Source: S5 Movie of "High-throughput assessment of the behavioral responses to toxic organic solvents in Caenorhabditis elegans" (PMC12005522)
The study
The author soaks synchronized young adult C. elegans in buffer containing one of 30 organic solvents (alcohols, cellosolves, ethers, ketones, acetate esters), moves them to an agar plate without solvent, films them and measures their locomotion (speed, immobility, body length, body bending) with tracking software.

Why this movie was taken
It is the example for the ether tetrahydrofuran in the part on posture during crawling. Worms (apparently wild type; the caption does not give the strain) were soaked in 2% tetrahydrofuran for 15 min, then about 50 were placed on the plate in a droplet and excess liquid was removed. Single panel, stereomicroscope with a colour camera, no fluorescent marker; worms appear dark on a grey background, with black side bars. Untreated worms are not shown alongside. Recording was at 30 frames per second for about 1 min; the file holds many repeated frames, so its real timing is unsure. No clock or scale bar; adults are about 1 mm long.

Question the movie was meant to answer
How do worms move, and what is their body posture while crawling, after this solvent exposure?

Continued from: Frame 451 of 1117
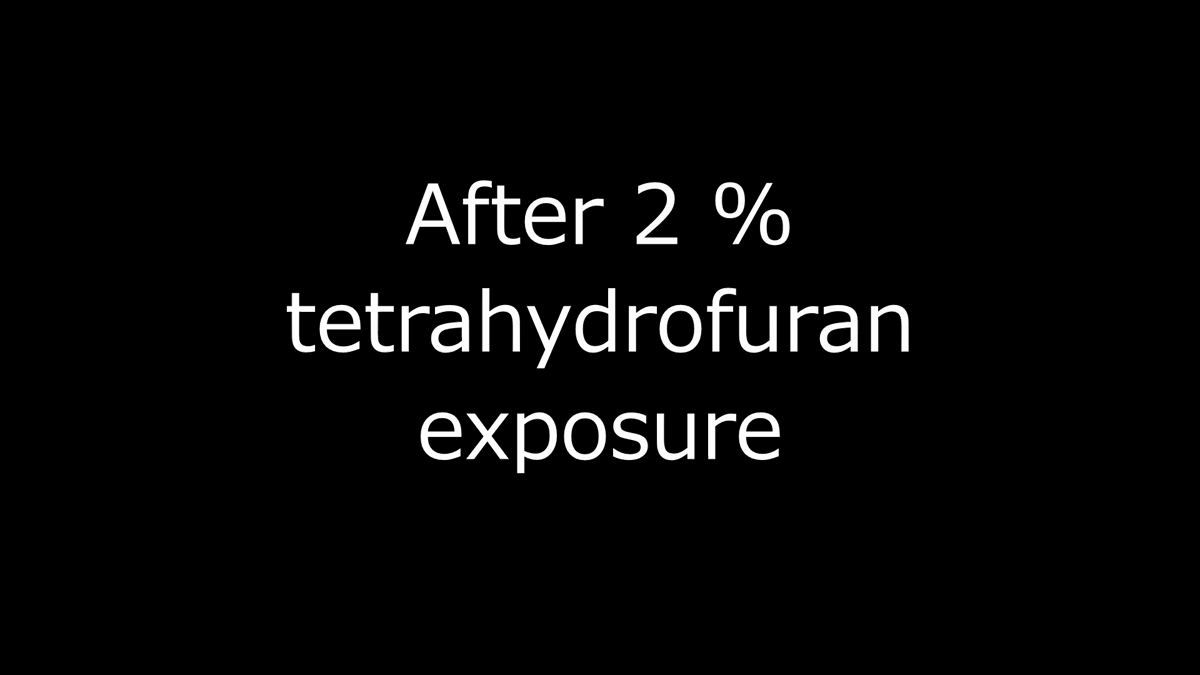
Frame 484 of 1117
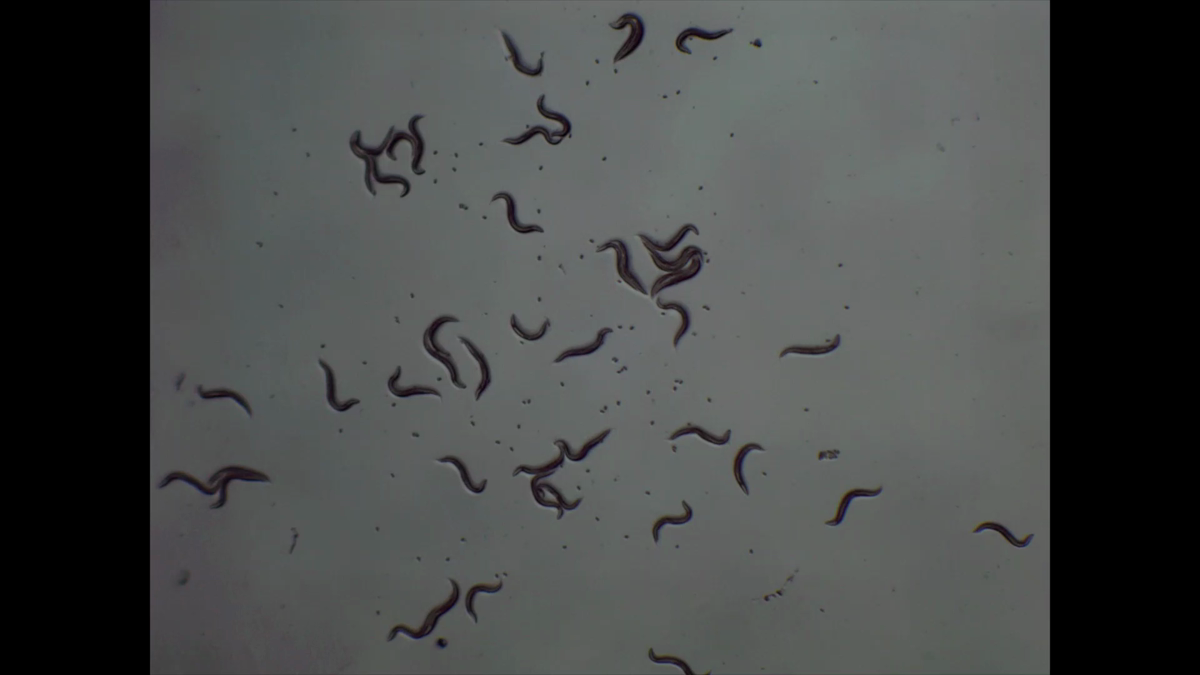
The worms soaked in tetrahydrofuran hold organized bends, so dorsal and ventral muscle are not uniformly slack or clamped, but the posture differs from the controls. One central worm forms a U, several are J-shaped with a sharply hooked end, and others keep a shallow S. A lone worm typically spans about 0.80 of its body length end to end, against 0.88 in the controls, and usually shows one change of curve along the body instead of two. The bodies also measure about 13% shorter. Deeper bends in a shorter body would fit raised muscle tone or weaker inhibition of the opposing side, though turning, crowding or a difference between batches could contribute. Without motion, I can't tell a travelling wave from a held posture.

Several worms remain in contact, including a central group with partly matching curves and a tangle below it, perhaps because they have dispersed little from the droplet or are held by liquid.

About 80 small oval bodies, probably eggs, lie among the adults, where the control plate had only a few specks. They may have been laid here or carried over in the droplet, so they don't yet show that these worms are laying.

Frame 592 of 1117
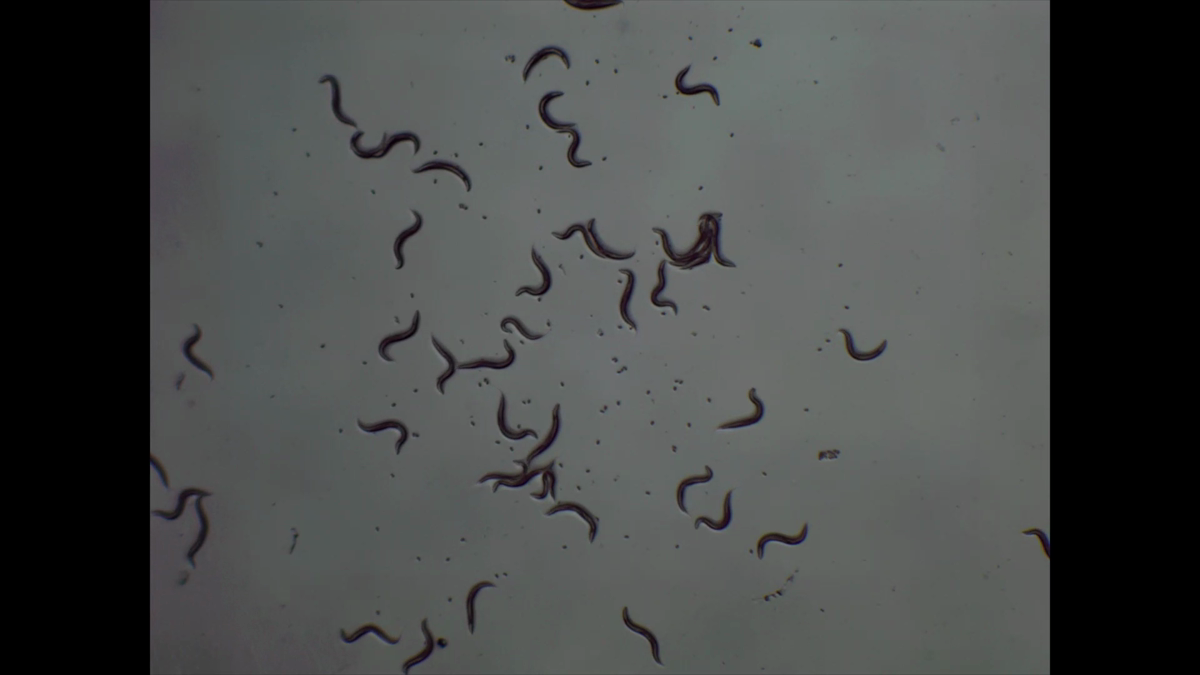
The tetrahydrofuran-treated worms can still generate and propagate bends, answering the earlier question of travelling wave versus held posture for most of them. A worm left of the central bundle reverses its curves while crawling about one body length, so dorsal and ventral muscle still alternate. A neighbour below folds into a tight J, then opens into an S and leaves in a new direction; at least that deep bend was a turn, not contracture.

Activity is uneven. The small U-shaped worm holds almost the same bend for most of the interval before rebending with little travel, and an arched worm near the top also pauses. Roughly one in six observations of a lone worm finds it almost stationary, against about one in fifty in the controls. Reduced motor drive from residual solvent is possible, but spontaneous pausing would look alike.

Progress is lower too: the typical worm covers about 0.8 body length per 100 frames, where the controls covered about 1. The upper-left tangle loosens into a chain, and a thick body left of centre resolves into two worms that part, while the central bundle stays bound, probably by contact or liquid.

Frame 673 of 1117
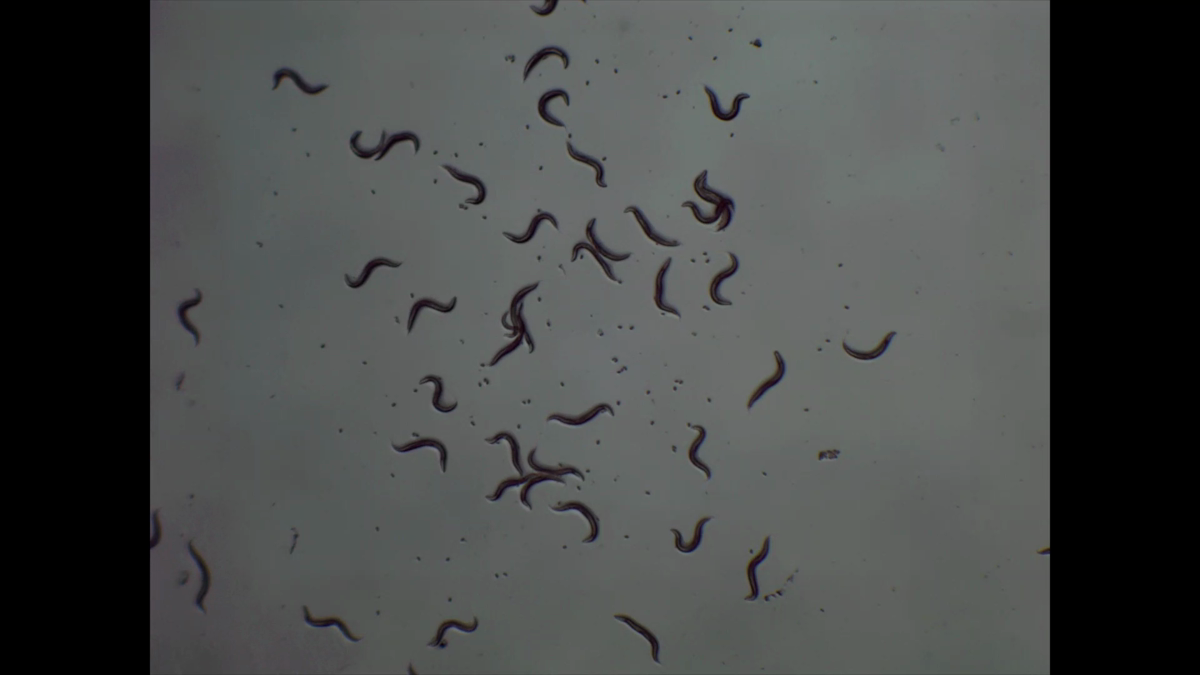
The tetrahydrofuran-treated worms can bend very deeply and recover. One left of the center folds until its body nearly closes into a loop, holds that briefly, then opens into a hooked S. This resembles the omega turn of untreated worms, in which a steep bend travels back along the body and reorients the animal (PMC3614513), so it is probably steering rather than spasm. Another near the center hooks one end, swings around and crawls into a neighboring worm.

The crowding is not simply left over from the droplet. Two worms converge on a small hooked animal and entangle with it, while worms slide free of both the upper-right bundle and the lower cluster, showing enough thrust to overcome contact.

The inactive minority persists: the arched worm near the top has barely moved across two intervals, and the upper-left pair keeps nearly the same curves. A held bend suggests sustained muscle tone or passive rest with little wave drive, but residual solvent and ordinary quiescence remain indistinguishable.

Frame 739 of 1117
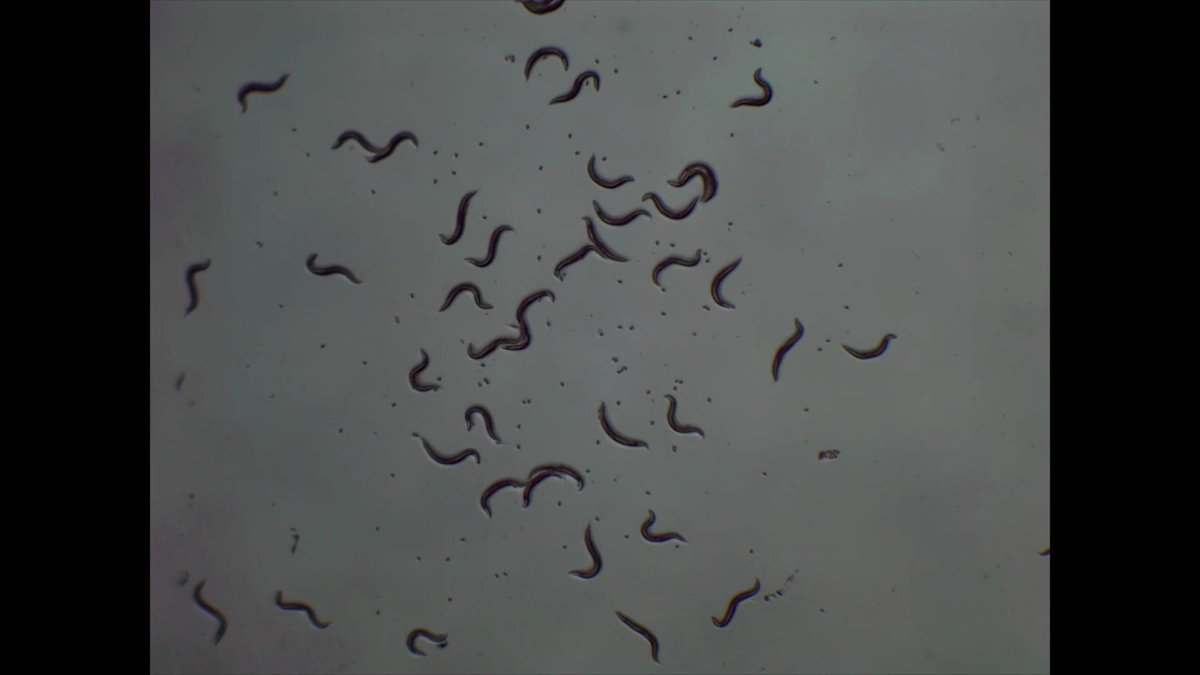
Wave generation now recovers in some of the treated worms that had been holding still. The C-shaped worm just below the arched one at the top gradually opens, forms an S and moves off a short distance, so its bend was reversible, not rigid contracture. The left member of the upper-left pair replaces its trough with an arch while its partner barely changes. Waning solvent effect or the end of a spontaneous pause could explain either.

The arched worm stays put for a third interval, and a nearly straight worm near the lower edge and a shallowly curved one at the right also hardly move. Because these still animals differ in posture, weak wave drive fits better than shared one-sided contraction.

Among active worms, one left of centre hooks its leading end, swings through a C and emerges roughly at a right angle to its old heading, supporting deep bends as steering.

The egg-laying system now appears active: new ovals lie on agar that was bare before, one uncovered as worms draw back from the upper-right bundle and another behind a worm crawling out below it to the left. They are probably eggs laid on the plate, since nothing lay at those spots earlier, though the moment of release is hidden under the bodies.

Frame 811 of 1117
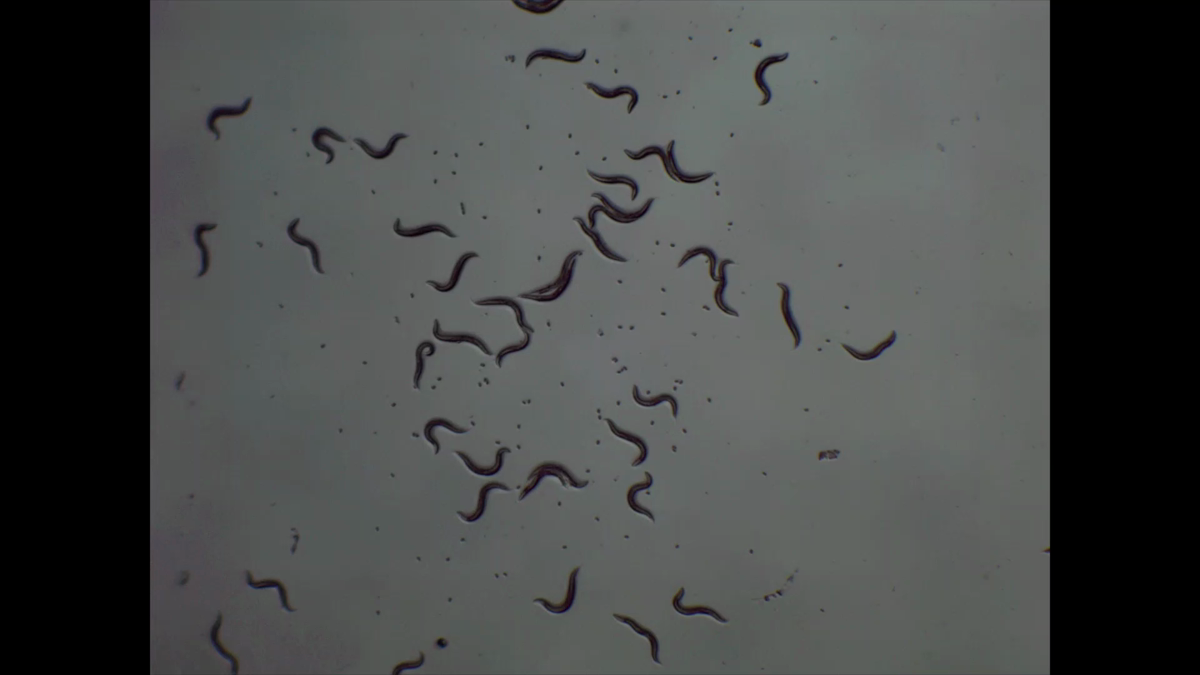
The wave generator restarts in the longest-resting animal: the arched worm near the top holds its bend for most of the interval, then opens into a shallow S. Its muscles were therefore neither locked nor exhausted, and the pause fits temporarily low motor drive, whether from fading solvent or ordinary quiescence. The nearly straight worm at the lower edge and the shallow curve at far right still barely change.

Contact may help arouse some animals. A C-shaped worm right of the bundle keeps its curve until a moving neighbour reaches it, then flattens and rebends into an S. Touch neurons can drive such responses in other work, but a coincident restart is possible.

More probable eggs come to light behind moving worms. Left of the bundle, a worm draws its tapered end off a short end-to-end string of ovals, and two more lie where upper-right worms move off. An end-to-end string suggests release in quick succession by one animal, so vulval muscle can contract in at least some treated worms.

The upper-left partner that hardly changed earlier swaps its arch for a trough, and the pair separates. Left of centre, a worm progressively curls one tip almost into a ring while its body straightens, showing local bending without whole-body contraction; its cause is unclear.

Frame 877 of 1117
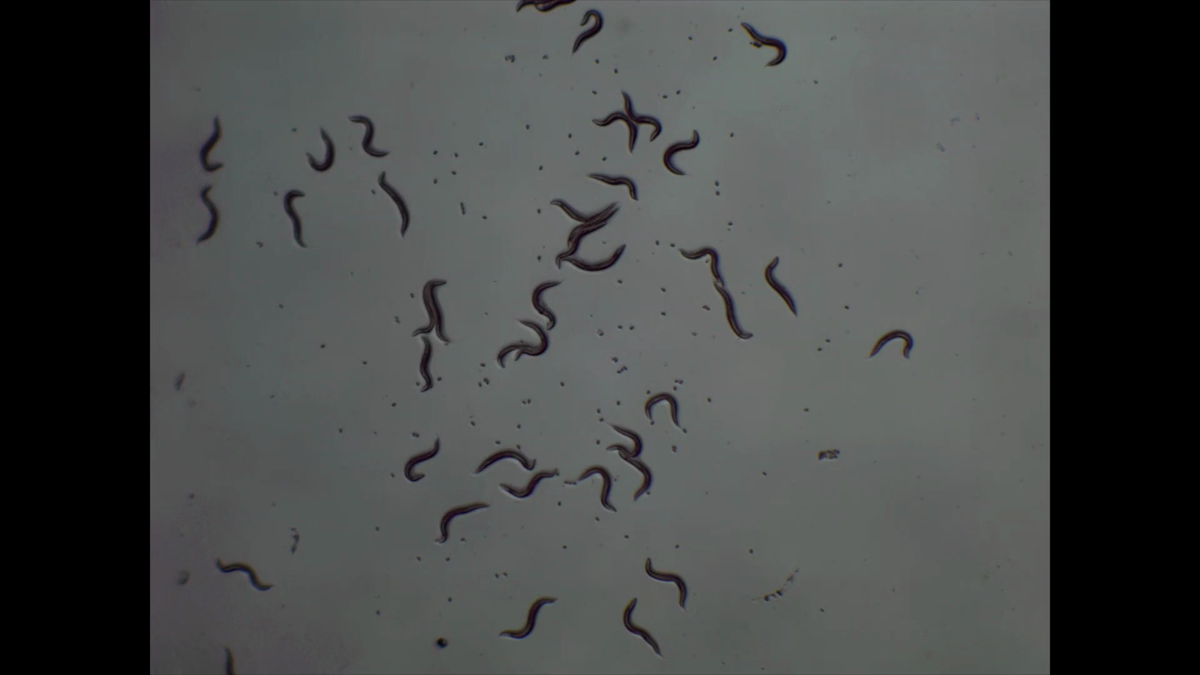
The motor circuit is now active in nearly all the treated worms, including long-resting ones. The far-right animal replaces its trough with an arch, passing through an S, and the nearly straight worm at the lower edge starts to bend at one end late in the interval. The formerly arched worm near the top now rebends repeatedly and swings to a new heading. This spread of activity fits waning low drive, though spontaneous rousing remains possible. One small curved worm above the central bundle still barely changes.

The ring-tipped worm left of centre resolves my earlier doubt about its curl: the tip closes against the body, the loop slides along, and the worm unrolls into a shallow S. That sequence resembles an omega turn rather than a local spasm, although little net travel follows.

Egg deposition probably continues alongside crawling. Below the centre, two worms that had met end to end crawl apart and leave three ovals in a row on bare agar, and near the top another oval is left behind a departing worm.

Crawling also rebuilds the groups. A worm leaves the central pair for the bundle above, another aligns with a neighbour on the left, and two cross near the top, so active encounters, not just droplet adhesion, sustain the contacts.

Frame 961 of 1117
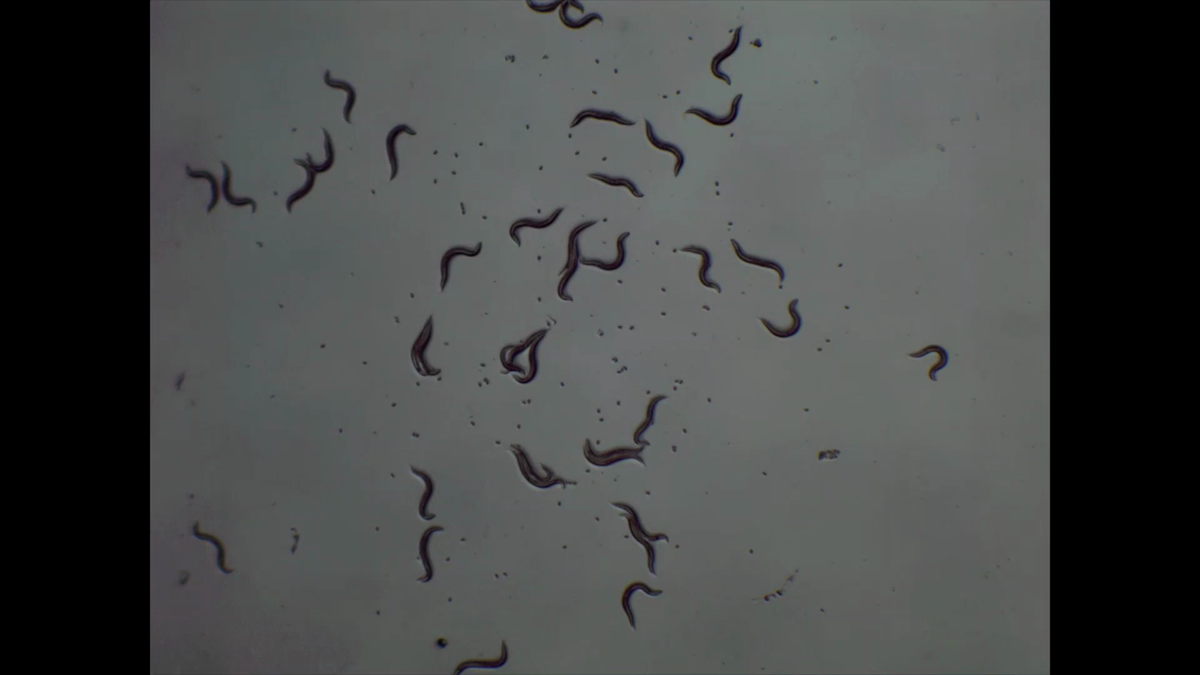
The motor circuit keeps most treated worms in rhythmic bending, and at least one wave still gives useful thrust. The far-right worm goes from arch to trough and back to an arch while advancing roughly two-thirds of a body length. Worms that crawl steadily on this plate take about 74 frames per cycle, against 52 in the controls, yet gain about 0.6 body length from each. Their lower progress therefore comes from slower waves and from pauses or turns, not from losing grip.

Deep bends remain reversible. In the pair below the centre, one worm curls almost into a ring, then opens to lie flat along its neighbour.

Muscle force and contact compete in the groups. One worm pulls out of the central bundle and another leaves the left-hand trio, whose remaining two stay aligned. Just left of centre, a worm slides into a pair and they fold into a compact knot, probably held by contact or a liquid film. As worms draw back at the central bundle and to its right, each leaves a further oval on agar that had been bare, probably another egg.

The small curved worm above the bundle flattens slightly but doesn't travel, so its wave drive remains low, from either solvent or rest.

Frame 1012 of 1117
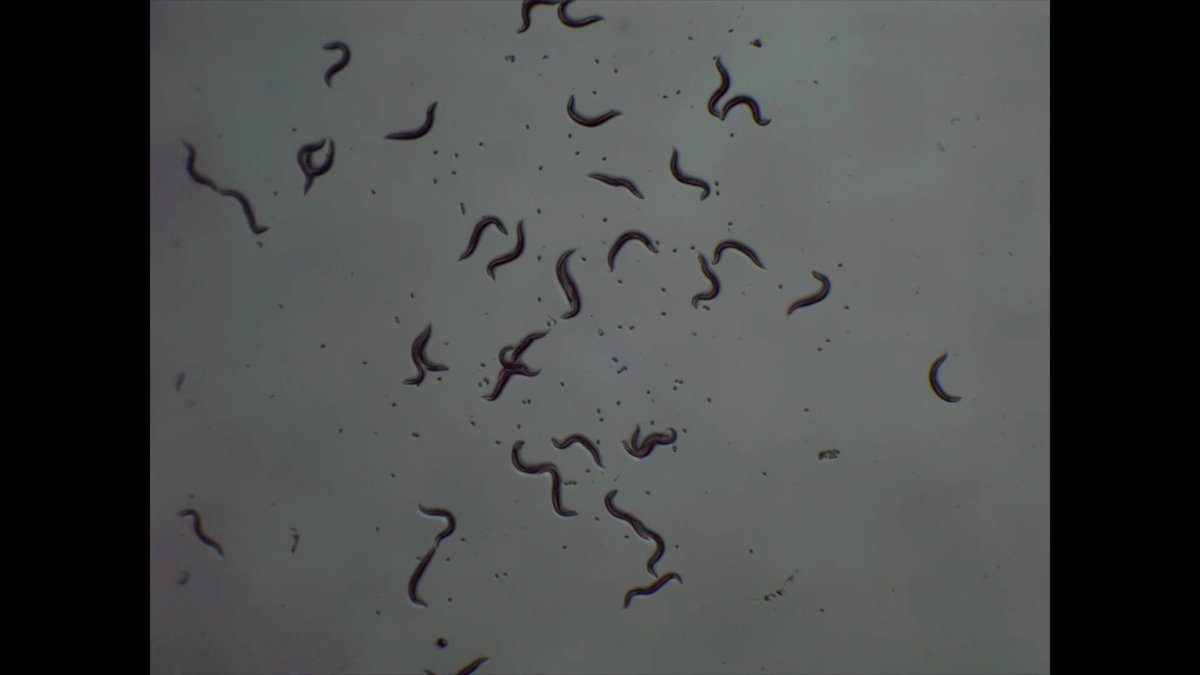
The motor circuit still sends alternating bends through most treated worms, but those bends yield uneven travel. The worm above the central bundle flattens its arch and rebuilds it as a deep trough almost in place. Dorsal and ventral muscle must have swapped contraction, yet a near-symmetric flip without a clear travelling phase gives little thrust. Weak wave propagation, slipping in a liquid film or a switch of direction could explain this. The far-right worm likewise passes from a hook through an S to a single C but travels less than before, so its earlier efficient progress was not sustained.

Contacts turn over through crawling. One worm joins the cluster below the centre while another slips out, the compact knot loosens as a worm slides partly free, and the upper-left pair slides nearly end to end. The left-hand pair instead curls into a closed loop.

The small curved worm stays still, keeping its drive unexplained.

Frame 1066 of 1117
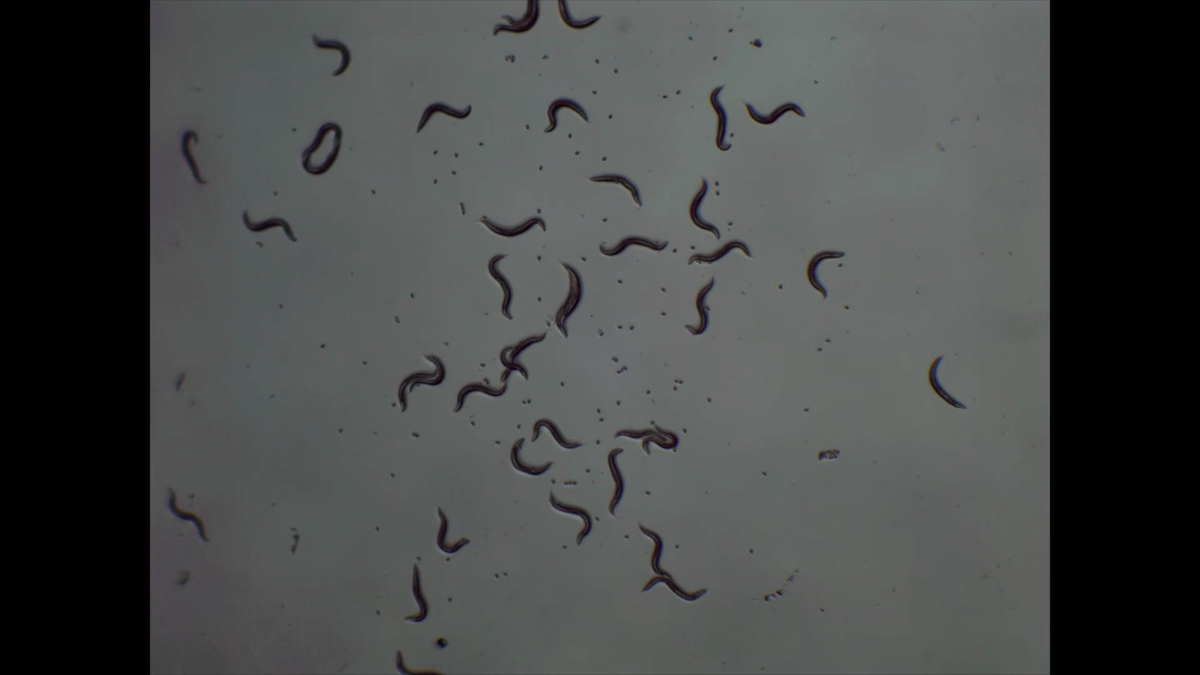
The motor circuit now gives several treated worms enough thrust to break up groups. The upper-left file, the lower-left pair and the pair below the central bundle all part, and two central worms touch briefly before separating as one replaces its arch with a trough. In the knot left of centre, one worm draws out lengthwise but stays joined at its end, so contact or liquid still resists muscle.

The worm that flipped its bend almost in place now passes from trough through an S to an arch, starting at one end, and moves about a third of a body length toward that end. Its earlier lack of a clear wave was therefore not lasting.

Probable egg laying continues: one worm near the top moves off a single oval, and below the centre another draws its end away from an oval beside the earlier row of three.

The left-hand loop opens into a smooth ring too long for one worm, so it is probably two aligned bodies rather than one animal's coil. The small curved worm deepens its arch without travelling and the far-right worm only opens its C slightly: weak drive, from solvent or rest.

